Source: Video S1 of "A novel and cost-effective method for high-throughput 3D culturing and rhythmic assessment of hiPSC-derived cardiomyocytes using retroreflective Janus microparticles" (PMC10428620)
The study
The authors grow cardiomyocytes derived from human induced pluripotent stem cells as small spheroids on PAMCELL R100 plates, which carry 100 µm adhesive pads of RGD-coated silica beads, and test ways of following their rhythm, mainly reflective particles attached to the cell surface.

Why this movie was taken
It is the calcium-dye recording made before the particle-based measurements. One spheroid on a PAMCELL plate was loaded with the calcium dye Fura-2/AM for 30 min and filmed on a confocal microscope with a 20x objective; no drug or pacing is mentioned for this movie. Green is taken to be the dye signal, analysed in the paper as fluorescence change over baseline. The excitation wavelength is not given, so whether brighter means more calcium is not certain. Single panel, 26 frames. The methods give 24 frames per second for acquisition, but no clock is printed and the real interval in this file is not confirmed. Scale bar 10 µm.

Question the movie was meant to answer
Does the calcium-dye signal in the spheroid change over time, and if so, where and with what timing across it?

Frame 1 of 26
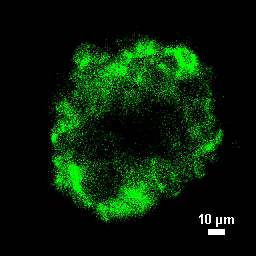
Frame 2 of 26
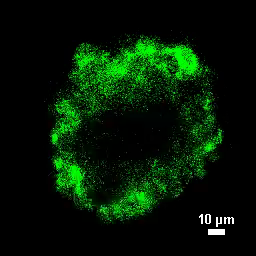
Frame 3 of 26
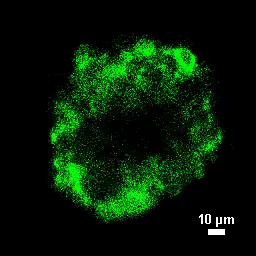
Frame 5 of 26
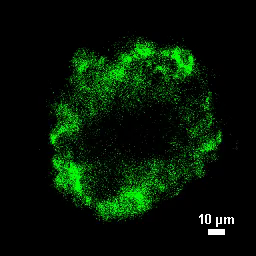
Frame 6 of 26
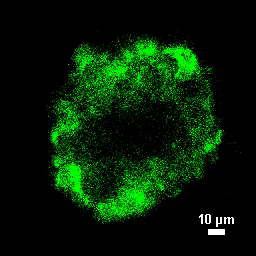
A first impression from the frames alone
Dye signal dips on a steady beat of about 2.4 frames, with a profile resembling an inverted calcium transient. Seen: the signal falls repeatedly around the whole rim and returns to the same bright level. At frames 7 and 19 the brightest cluster is dim or starting to dim while nearly in its relaxed position. Established: Fura-2 emission falls with calcium when excited near 380 nm, and contraction follows the calcium rise. Inference: with the likely scan order, the dip is a calcium rise read as dimming. If so, a fluorescence-over-baseline plot that treats brightening as calcium gain would be upside down, with diastole read as the peak.

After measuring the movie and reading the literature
Heart spheroid's calcium dye dims at each beat
In one beating ball of heart cells the calcium dye grows darker, not brighter, around each contraction, which probably means that darkening marks the calcium rise, though no test in the paper proves it.

What cannot be tested comes first: the movie has no drug, no second wavelength, no contraction blocker and no stated excitation line. The cause of the dimming is therefore inferred. The dimming itself is seen, in one spheroid.

The rim's brightness repeats every 2.4 frames, and all 26 frames folded on that period lie on one curve: a bright plateau, a sharp fall and a slow recovery. 237 of 244 small blocks darken. The first reader's observation holds.

Few frames per beat make the period aliased, so the folded curve could run backwards. The phase shift down the rows fits a scanned frame but cannot choose, because the crop is unknown. Movement helps. Tracking that ignores overall brightness, checked on an imposed shift and on thinned frames, shows the rim at rest through the bright plateau and displaced during the dip. This holds in either direction of time. If brightness meant calcium, calcium would be high in relaxed muscle.

That leaves two readings: calcium seen as dimming, or tissue moving out of the plane. I tested between them. After following the moving tissue, dimming remains in 54 of 54 windows and is unrelated to how far they shift (rho -0.08); six windows that moved under a pixel dim as much as the rest. Contrast rises in the dip in 7 of 7 clusters, whereas defocus should lower it, although clipping of the display could contribute. Dimming starts before displacement robustly in only 3 of 7 clusters, all along the upper rim, by 0.04-0.09 cycle. Two show a weak lead that depends on the fit, the bottom shows none, and the right, which barely moves, shows the opposite. Motion recovers before brightness in three lower and left clusters but not in the upper ones. Tracking sees no movement in depth, so a movement share remains likely, and movement as the main cause keeps about a 20% chance.

Calcium and contraction measured together in such cells run calcium first, with the longer tail. Resting Fura-2 cells are bright under 380 nm light, and the paper speaks of near-violet excitation. I put dimming as calcium rise at 75%.

The paper says only that synchronized transients were observed. Its rhythm figures plot particle movement, so the suggestion of an upside-down calcium plot has nothing to attach to. Its beat periods suggest 2-3 frames per second, not 24. No other dye movie exists to test repetition.

Fura-2 dimming at long excitation is textbook. This is a reading caution for one movie, not new biology.

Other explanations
1. Out-of-plane movement makes most of the dip (about 0.2). For: clusters shift 0.5-4 px at the beat frequency; bottom dimming and shift start together; the right cluster shows the reverse order; lower-left structure match in the dip (0.960) is below the thinned control (0.985); overlap with contraction is also what a movement artefact would give. Against: no correlation of drop with in-plane shift, the same drop in six nearly still windows, higher not lower contrast, large early dimming before shift at the top, kept ring structure in frames 7 and 19. A single plane cannot exclude it.
2. Brightness = calcium with the time alias reversed (0.586 cycles/frame; about 0.03). Gives a fast rise and slow decay, but the rise would come as displacement ends and calcium would be high in relaxation. Needs a bottom-to-top scan. The edge slope (0.246) does not exclude it, because the crop is unknown.
3. Laser flicker, per-frame rescaling or bleaching (about 0.01). Against: same frequency as movement, no trend.
4. Slow conduction wave instead of scan phase: about 0.25 cycle over 128 um would be far slower than cardiac conduction (established knowledge); scanning explains it more simply.

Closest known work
Nearest: PMC5754453 (opened), simultaneous calcium and contraction in hiPSC-CMs. Same: calcium onset precedes motion (wild type 163 +/- 132 ms), calcium has the longer tail. Differs: Fluo-4 brightening, not Fura-2 dimming, and not spheroids. PMC2763293 (opened): resting Fura-2 cells dim at 340, bright at 380 nm, the basis of the inverted signal; neurons, ratiometric. PMC3466138 (opened): 340/380 Fura-2 in mouse hearts; two wavelengths. PMC5836901 (opened): excitation peak shifts from 380 to 340 nm on calcium binding. PMC10428620 (source, opened): transients reported without polarity. Seven searches gave no direct match for single-wavelength Fura-2 dimming in cardiac spheroids, judged from titles and openings only. What is left as new: only that this particular published movie appears to show the inverted polarity.

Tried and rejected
First-harmonic lag between brightness and motion gave false half-cycle values in lower clusters because the motion axis sign was badly set; replaced by edge timing. My first claim that dimming leads in five of six clusters was narrowed: with moving windows, other harmonics and the seventh cluster it is robust in 3 of 7. Row phase slope was tried to choose between 0.414 and 0.586 cycles/frame: 0.18 by harmonic fit, 0.246 by falling edge; with unknown crop it does not decide. The rising-edge slope was too noisy (-0.053 +/- 0.060). Overlap of dip and contraction does not separate calcium from movement, so it is used only against normal polarity.

